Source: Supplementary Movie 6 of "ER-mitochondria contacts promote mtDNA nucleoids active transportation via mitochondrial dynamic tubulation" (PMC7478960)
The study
The authors use live-cell super-resolution imaging of cultured mammalian cells to study how mitochondrial DNA (mtDNA), packaged into nucleoids, is distributed within mitochondria, and test the part played by Mic60, a main subunit of the MICOS complex of the mitochondrial inner membrane.

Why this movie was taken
It compares mtDNA in a control cell (left panel, labelled Control) and a cell in which Mic60 was knocked down with siRNA (right panel, labelled Mic60 RNAi). Both are live Cos-7 cells expressing mito-DsRed (mitochondria) and stained with the DNA dye PicoGreen (mtDNA), filmed by grazing incidence structured illumination microscopy. The display colours are not stated; mitochondria appear to be shown in green and mtDNA in red, yellow where they overlap. White arrowheads mark mtDNA. The printed clock runs from 00:00 to 00:19, probably minutes:seconds; the unit and frame interval are not stated. Scale bar 2 µm.

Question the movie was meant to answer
How does mtDNA behave over time in a control cell and in a Mic60 knockdown cell?

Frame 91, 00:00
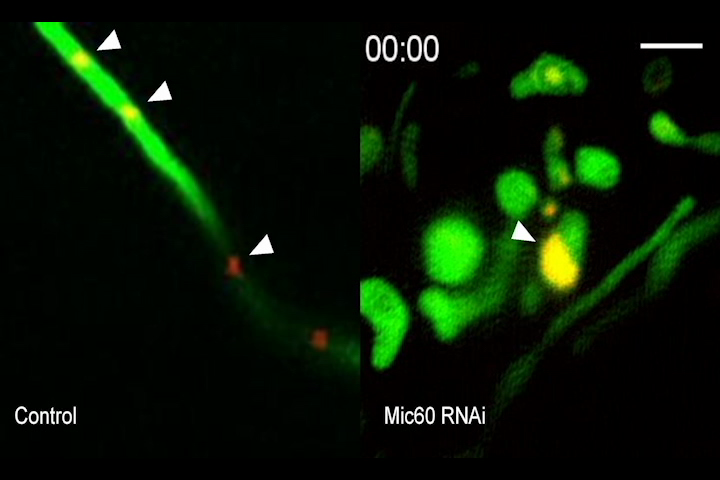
Each of these Cos-7 cells carries many copies of mtDNA, packed with proteins into nucleoids in the mitochondrial matrix and usually associated with the inner membrane. From other work, Mic60 helps build crista junctions, where cristae join the inner boundary membrane, and MICOS links that membrane to the outer one. Fusion, fission and transport along the cytoskeleton normally help keep nucleoids distributed through the network. The experiment asks whether mtDNA still behaves normally when Mic60 is depleted.

At the start, the control mitochondrion is a slender tubule with small, separate PicoGreen-labelled nucleoids strung along it, roughly 2 to 6 µm apart. Two lie within strong mito-DsRed signal; two lie where that signal fades, probably because the tubule thins or leaves the thin illuminated layer, so they need not be outside the mitochondrion.

In the Mic60-depleted cell, many mitochondria are swollen spheres or blunt bodies up to about 2 µm across, though some thin tubules remain. One mitochondrion holds a PicoGreen mass well over 1 µm long, far larger than a control nucleoid, while several neighbours show little or no mtDNA. This suggests many nucleoids have clustered, although excess replication or failed segregation could also contribute. One frame cannot show how the mass formed or whether it moves.

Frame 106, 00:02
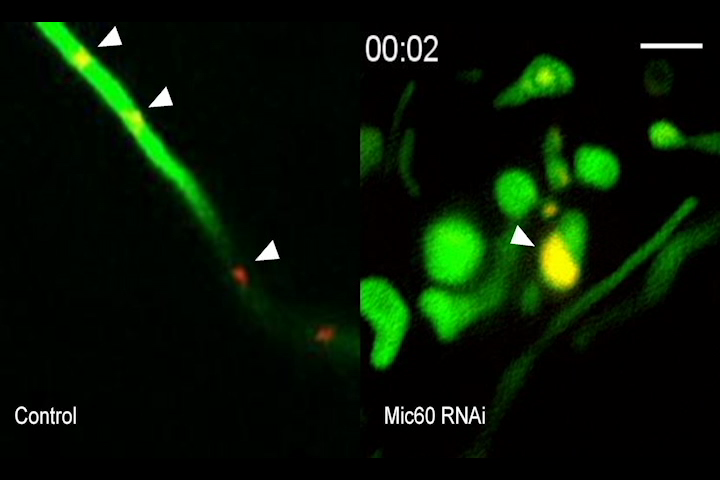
In the control, mtDNA is moving while staying as separate nucleoids. The uppermost nucleoid hardly moves, but the next two each shift about 0.3 µm down the tubule, so the gap between the first two widens from about 2.3 to 2.6 µm while the second and third keep their spacing. The lowest nucleoid also shifts as its faint stretch of tubule changes position. Part of this movement is therefore probably the tubule bending or being pulled along the cytoskeleton, and part may be nucleoids sliding within the matrix.

In the Mic60-depleted cell, the large mtDNA mass stays put, without visibly splitting or releasing nucleoids, and its host mitochondrion barely changes. Mitochondrial motility is not lost altogether: a neighbour draws in one lobe and extends a tapered tip, and its small nucleoid shifts about 0.25 µm. The stillness so far is thus local to the mass and its host, and one interval cannot show whether clustering itself immobilises mtDNA.

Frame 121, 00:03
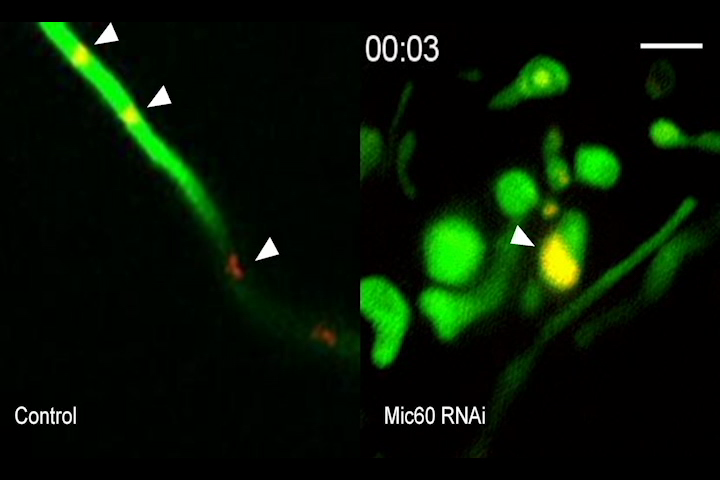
The control nucleoids reverse direction while remaining separate. The second and third move about 0.25 and 0.35 µm back up the tubule, undoing most of their earlier advance, and the first follows by only about 0.1 µm. Because neighbouring gaps change by only about 0.1 µm and the tubule itself shifts slightly, much of this is probably nucleoids being carried as the mitochondrion bends or is tugged back and forth, with little independent sliding. The two lower nucleoids also change from compact to elongated, two-lobed shapes. Each could be a loose nucleoid or a closely apposed pair, but because both change together where signal is weak, motion during exposure or SIM reconstruction could also explain it; division is not established.

In the Mic60-depleted cell, the large mtDNA mass again stays in place without splitting. The tapered neighbour continues to shift slightly with its own nucleoid, so the mass's immobility persists beside a mitochondrion that still moves.

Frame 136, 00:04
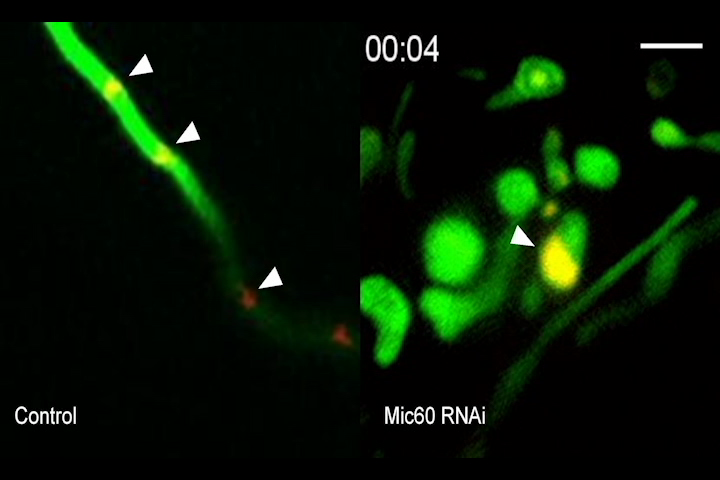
The control tubule now carries its mtDNA much farther than before. The first two nucleoids travel about 1.5 and 1.7 µm down the tubule, while the third moves about 1.2 µm and the lowest about 0.5 µm. The upper pair advances almost together, and the tubule becomes more bent with the second nucleoid at the bend, so the mitochondrion was probably pushed or pulled lengthwise along the cytoskeleton and buckled. The uneven travel, which shortens the gap between the second and third from about 6.0 to 5.5 µm, could reflect that buckling, tilt in depth, or some sliding within the matrix. The lower two nucleoids look more compact again, which weakens the idea that either was dividing.

In the Mic60-depleted cell, the mtDNA mass remains fixed and unsplit. Its tapered neighbour drifts only slightly, carrying its nucleoid along. The contrast in mtDNA mobility is now clear, but it could arise from host-mitochondrion motility as much as from clustering.

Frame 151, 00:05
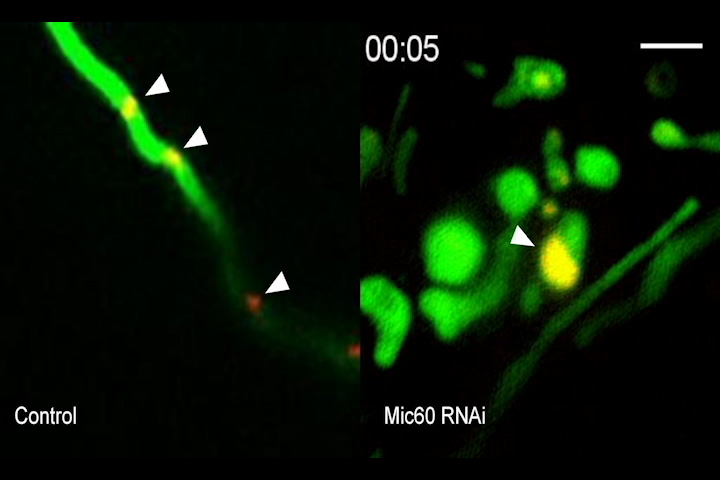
The control mitochondrion folds into a sharp S-shaped bend as its mtDNA continues down the tubule. The first nucleoid advances about 0.85 µm but the second, lying at the bend, only about 0.35 µm, so their straight-line gap falls from about 2.8 to 2.2 µm. Distance along the curve shortens nearly as much, by about 0.5 µm, so folding itself explains little of the approach. Local compression of the tubule, perhaps pushed lengthwise against a point of resistance, tilt in depth, or sliding of the first nucleoid in the matrix must supply most of it. The third nucleoid moves about 0.2 µm, keeping its distance from the second, and the lowest reaches the edge of the field. All remain separate.

In the Mic60-depleted cell, the mtDNA mass again neither moves nor splits. Its tapered neighbour draws in part of its tip and broadens, and that mitochondrion's own nucleoid shifts slightly, about 0.1 µm. A small nucleoid can therefore still shift with a reshaping mitochondrion after Mic60 depletion, while the clustered mtDNA stays in a nearly static host.

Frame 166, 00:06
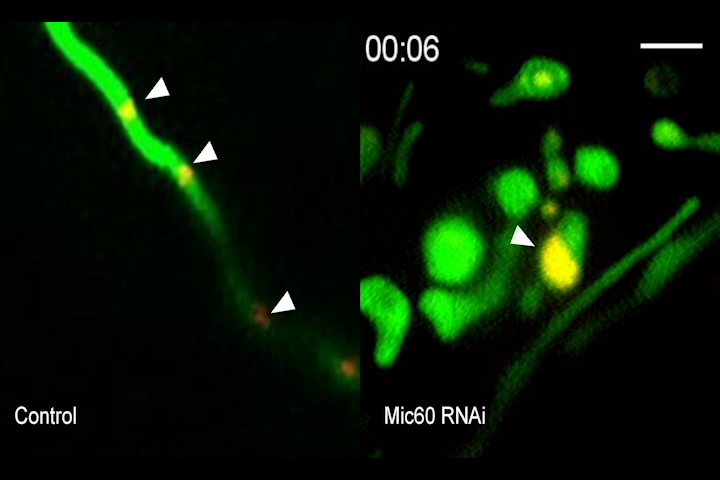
The control mtDNA spreads out again as the second nucleoid leaves the S-shaped bend. The first nucleoid hardly moves (about 0.1 µm), while the second and third advance about 0.65 and 0.5 µm. The bend opens partly but stays in almost the same place, and the second nucleoid now lies beyond it. The first gap recovers from about 2.2 to 2.8 µm, and distance along the tubule regains about 0.55 µm, so unfolding alone cannot account for it. Either the tubule was threaded through a bend held at one site and released from compression, or the nucleoid slid through it in the matrix; nothing here separates these. The second and third nucleoids keep nearly the same spacing, as expected if the lower stretch moved as a unit. The lowest re-enters the field, shifting largely sideways with its tubule, probably because that stretch is bowing.

In the Mic60-depleted cell, the mtDNA mass and its host stay in place, with no splitting or release. The tapered neighbour rounds its body and keeps a narrow tail, yet its central nucleoid barely shifts, so reshaping a mitochondrion does not necessarily displace its mtDNA.

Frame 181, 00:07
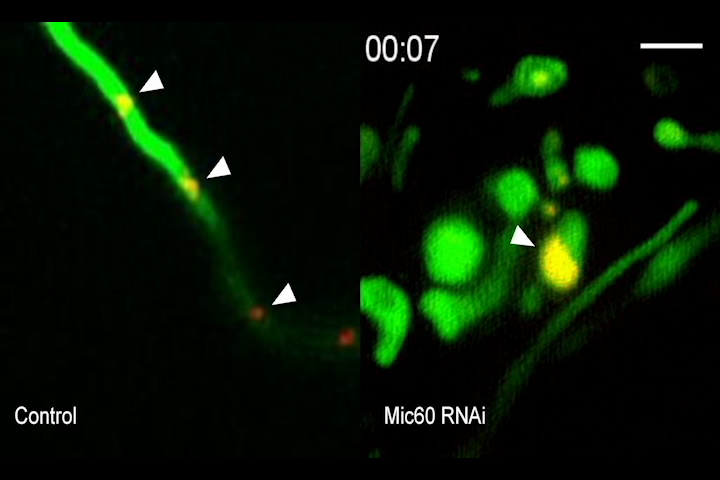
The control mtDNA now spreads in opposite directions along the tubule. The first nucleoid moves back about 0.3 µm while the second advances about 0.4 µm, widening their gap from about 2.8 to 3.5 µm, wider than any earlier gap. The bend between them changes little, and distance along the tubule grows by about 0.65 µm, so unfolding contributes almost nothing. Local stretching of the tubule, a change in tilt, or nucleoids sliding within the matrix must account for it. The third shifts back about 0.2 µm, so it no longer keeps its spacing from the second; the lower stretch is not moving as a rigid unit. The lowest swings about 1 µm sideways with its tubule, which turns more sharply near the third nucleoid.

In the Mic60-depleted cell, the mtDNA mass stays fixed and unsplit. Its tapered neighbour reshapes only slightly and its nucleoid barely moves.

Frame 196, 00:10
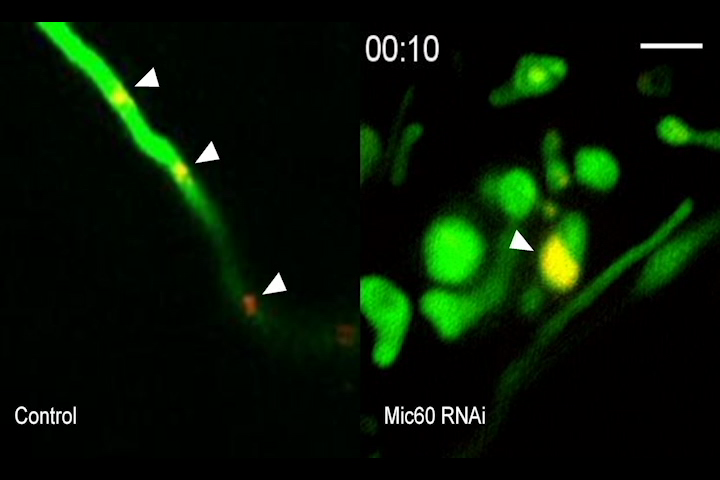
The control mtDNA moves back up the tubule without merging or splitting. The first, second and third nucleoids make net backward moves of about 0.2, 0.55 and 0.4 µm, while the lowest barely moves. The shared direction suggests that the mitochondrion itself was drawn back, probably by cytoskeletal pulling or release of strain. The second nucleoid travels farthest, and its gap from the first falls from about 3.5 to 3.2 µm while the bend between them hardly changes shape. The previous widening was therefore partly reversible, which fits elastic stretching of the tubule, although sliding in the matrix remains possible. Because the clock advances by three units here, back-and-forth movement in between could be missed.

In the Mic60-depleted cell, the mtDNA mass stays fixed and unsplit even over this longer interval, but its surroundings change. A second rounded mitochondrial body, until now only a dim shoulder, becomes distinct against one of the swollen spheres. It may have risen into the illuminated layer, moved in, or bulged from the sphere, so neither division nor fusion can be inferred. A small nucleoid just beside the mass loses about 30% of its PicoGreen signal, while the mass dims far less. Motility is thus weak but not abolished around the static mass.

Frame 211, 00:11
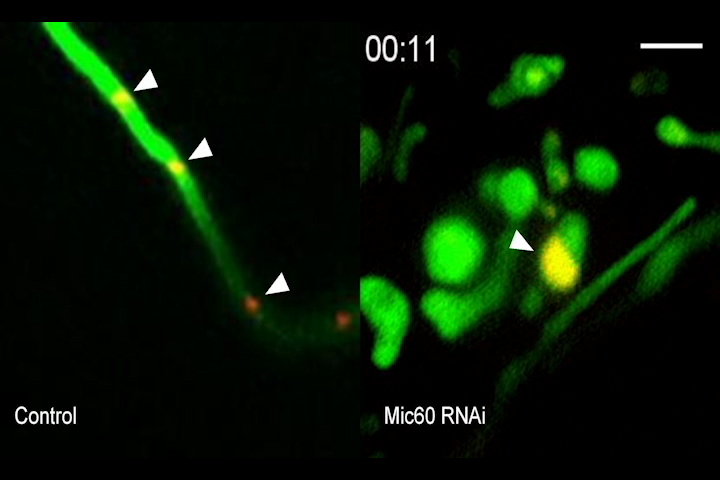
The control tubule is probably drawn taut below its second nucleoid. That nucleoid slips back a further 0.2 µm while the third stays nearly in place, so their gap grows from about 4.8 to 5.0 µm, and the stretch between them changes from a gentle curve to a thin, straight line. More mito-DsRed is visible there, so part of it may also have tilted into the illuminated layer. Above, the first nucleoid barely moves and its gap to the second shrinks from about 3.1 to 2.8 µm, even though the kink between them flattens. Folding cannot explain this shortening; elastic recoil of the tubule, tilt or sliding within the matrix could. The lowest nucleoid swings about 0.5 µm with its stretch of tubule and looks compact again, which argues against division.

In the Mic60-depleted cell, the mtDNA mass remains fixed and unsplit. The tapered neighbour's small nucleoid and a thin tubule's tip each shift only about 0.1 µm.

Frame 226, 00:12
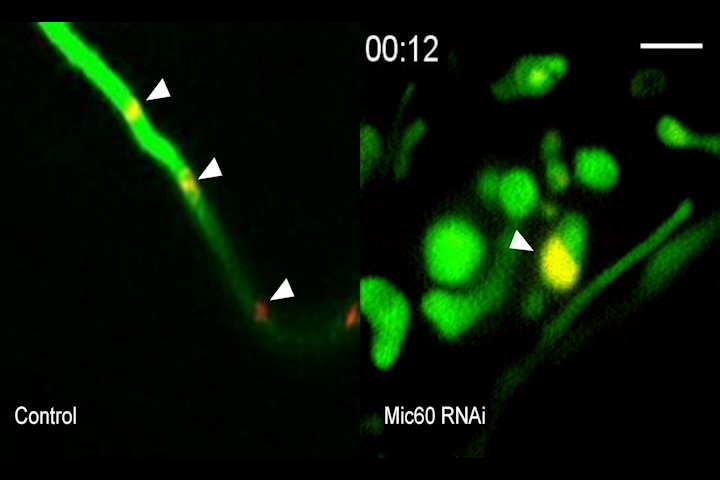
The control tubule moves its mtDNA forward again, probably because it is pushed or pulled along the cytoskeleton. The first two nucleoids advance about 0.55 and 0.65 µm, nearly keeping their spacing, while the third moves only about 0.4 µm. The gap between the second and third falls from about 5.2 to 4.8 µm although that stretch stays almost straight, so folding is not the main cause. Release of the tautness inferred earlier would fit, as would tilt in depth or some sliding in the matrix. The second nucleoid, the fastest mover, now looks drawn out along the tubule with uneven edges. Motion during SIM acquisition probably contributes, but loosening or two closely apposed nucleoids remain possible.

In the Mic60-depleted cell, the mtDNA mass stays fixed and unsplit. The rounded body beside the swollen sphere grows brighter, and the small nucleoid next to the mass fades further. The tapered neighbour shortens its tail but its nucleoid shifts by less than 0.1 µm, and the thin tubule's tip retracts by about 0.15 µm, so the mass remains still beside mitochondria that change.

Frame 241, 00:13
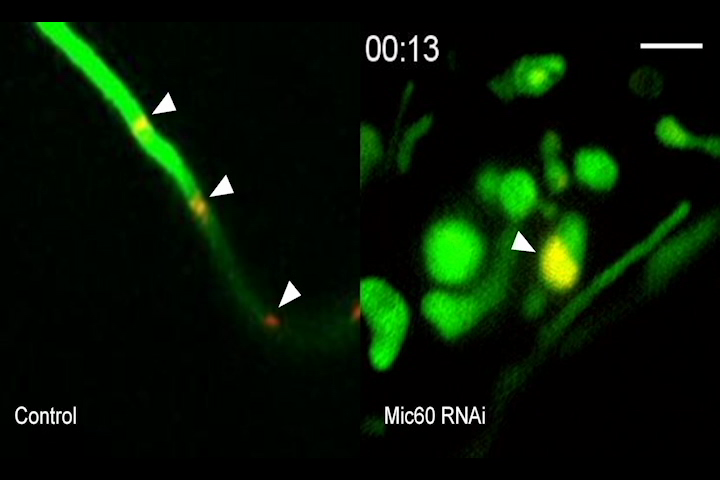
The control tubule keeps carrying its mtDNA forward, probably because the same push or pull along the cytoskeleton continues. The first three nucleoids advance about 0.55, 0.8 and 0.45 µm and stay separate. The second again leads, so its gap from the first widens by about 0.3 µm as the bend between them straightens, while its gap to the third shrinks from about 4.8 to 4.5 µm. The lower stretch now bows, as expected if it is being compressed, but the curve is too shallow to explain all the shortening. Because its mito-DsRed signal also fades, tilt out of the illuminated layer probably contributes, and sliding in the matrix remains possible. The third nucleoid looks more compact, so its shape change is reversible and gives no sign of division.

In the Mic60-depleted cell, the mtDNA mass and its host stay fixed and unsplit. The small nucleoid beside it is now almost undetectable with PicoGreen, although part of the mito-DsRed signal around it remains. Since the mass and another small nucleoid nearby have dimmed far less, general bleaching is not enough; the nucleoid may have moved out of the illuminated layer or lost its DNA or dye. A short tubule farther away extends or shifts its tip by about 0.25 µm, so some motility persists.

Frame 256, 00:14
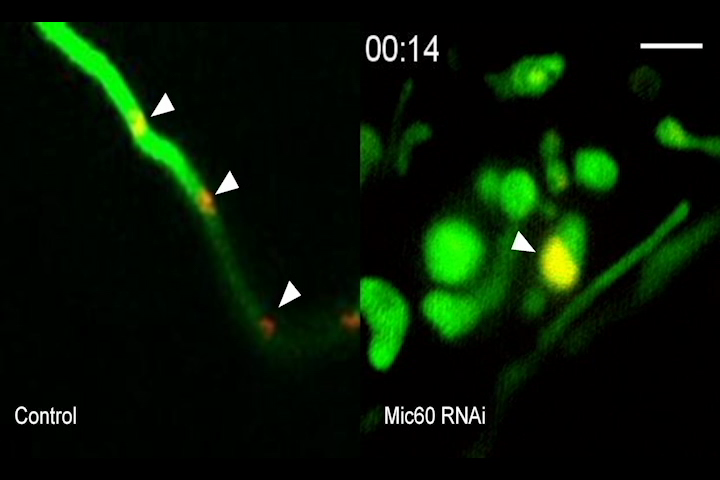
The control tubule stops its forward run and buckles sideways instead, carrying its mtDNA with it. The kink just below the first nucleoid sharpens and another bend appears above it, probably because the mitochondrion is still under lengthwise load while its lower part resists or is held. The second nucleoid shifts about 0.25 µm, almost entirely across the tubule's axis and together with the tubule, which is strong evidence that it is being carried. The first moves only about 0.1 µm, and the third and lowest about 0.2 and 0.35 µm as the lower stretch bows. Both measured gaps change by only about 0.1 µm, so there is little sign of sliding, and all the nucleoids remain separate.

In the Mic60-depleted cell, the mtDNA mass and its host again stay in place without splitting. The short tubule farther away bends its tip over by about 0.5 µm, so this cell can still move thin mitochondria while the cluster is static.

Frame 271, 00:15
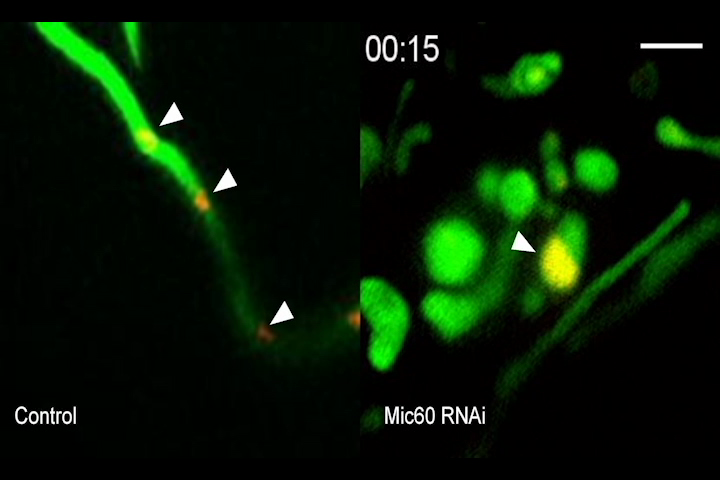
The control mitochondrion again carries its mtDNA unevenly: the first nucleoid advances about 0.5 µm while the second slips about 0.15 µm back and sideways, so their gap falls from about 3.3 to 2.8 µm. The first now sits in the kink that had lain just below it. The tubule may have been pushed through this bend, its lower part resisting, but distance along the curve shortens almost as much, so compression, tilt or sliding in the matrix probably contributes. The third moves about 0.3 µm away from the second as the lower stretch straightens, and the lowest shifts only slightly, at the field's edge. All stay separate. The tip of another mitochondrion appears beside the tubule, without visible mtDNA and without touching it, so there is no sign of fusion.

In the Mic60-depleted cell, the mtDNA mass and its host stay fixed and unsplit. A nearby blunt mitochondrion changes its outline slightly, while the tapered neighbour and its small nucleoid barely move.

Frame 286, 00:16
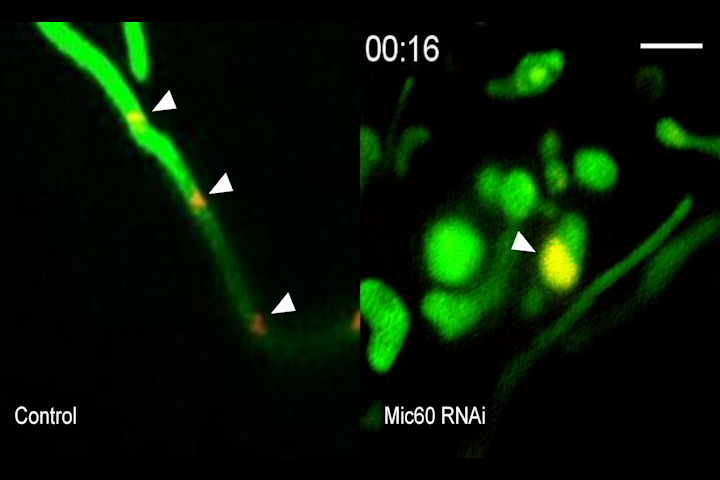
The control mtDNA moves partly back up the tubule, probably by elastic recoil or by sliding in the matrix. The first nucleoid retreats about 0.8 µm and leaves the kink it had just entered, while the second shifts only about 0.15 µm. Their gap therefore recovers from about 2.8 to 3.4 µm, close to its value before the last interval. This reversibility fits recoil of a compressed tubule. Yet the kink itself moves only about 0.1 µm, so the nucleoid has clearly moved relative to it: either the tubule was drawn back through a bend held in place, or the nucleoid slid within a tubule that stayed put. The third moves back about 0.35 µm, closing on the second, and all stay separate. The neighbouring mitochondrion's tip extends about 0.5 µm alongside and thickens, probably advancing while entering the illuminated layer; a dark gap persists, so the two have not visibly fused.

In the Mic60-depleted cell, the mtDNA mass and its host remain fixed and unsplit. The long thin tubule extends or shifts its tip about 0.2 µm, and the tapered neighbour's nucleoid barely moves, so limited motility again surrounds the static cluster.

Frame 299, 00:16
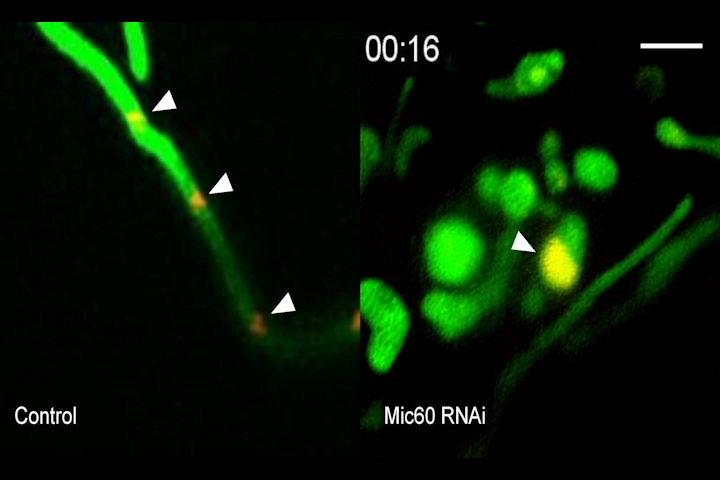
Neither cell visibly changes here: the control nucleoids keep their places along the tubule, and the Mic60-depleted cell's mtDNA mass stays whole in its host. The clock still reads 00:16 and even the mitochondria that had been moving are unchanged, so this is almost certainly the same time point held on display. It therefore says nothing about whether the control tubule's recoil has ended, and adds no evidence that the clustered mtDNA is immobile.

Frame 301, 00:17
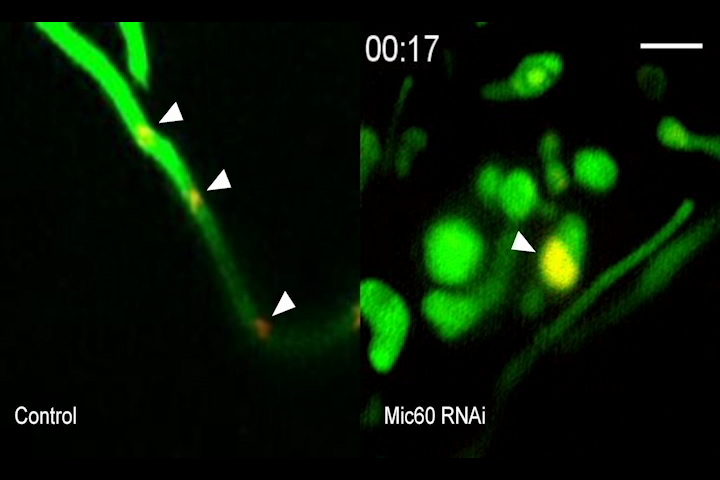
The control mitochondrion again lets its first nucleoid run ahead of the second, closely repeating the state at 00:15. The first advances about 0.6 µm into the kink, while the second and third shift only about 0.15 µm each, so the first gap falls from about 3.4 to 2.7 µm as the second widens slightly. The kink itself hardly shifts, so either the tubule is fed through a held bend and compressed, or the nucleoid slides in the matrix; this repeat in a nearly fixed shape strengthens the case for some sliding, without proving it. All stay separate. The neighbouring mitochondrion's tip extends about 0.25 µm and tapers alongside, but a dark gap remains, so there is still no visible fusion.

In the Mic60-depleted cell, the mtDNA mass and its host stay fixed and unsplit. The tapered neighbour lengthens its tail by about 0.15 µm and its small nucleoid shifts by only about 0.1 µm, again showing that local reshaping need not carry mtDNA far.

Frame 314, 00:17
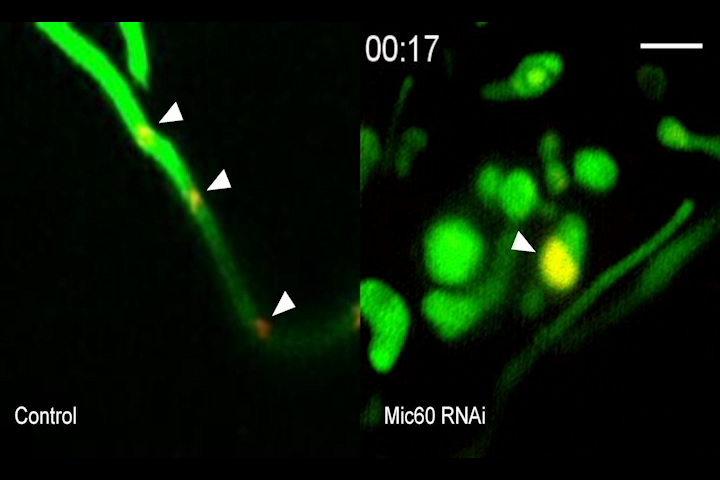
Neither cell visibly changes here: the control mitochondrion keeps its first nucleoid in the kink, with the second and third in their places below it, and the Mic60-depleted cell's mtDNA mass stays whole in its host. The clock still reads 00:17, and even the structures that moved most just before, the neighbouring mitochondrion's tip in the control and the tapered neighbour's tail in the depleted cell, are unchanged, so this is almost certainly the same time point held on display. It therefore cannot show whether the first nucleoid settles in the kink or springs back as it did after 00:15, and it adds no evidence for sliding in the matrix, for fusion with the neighbouring tip, or for immobility of the clustered mtDNA.

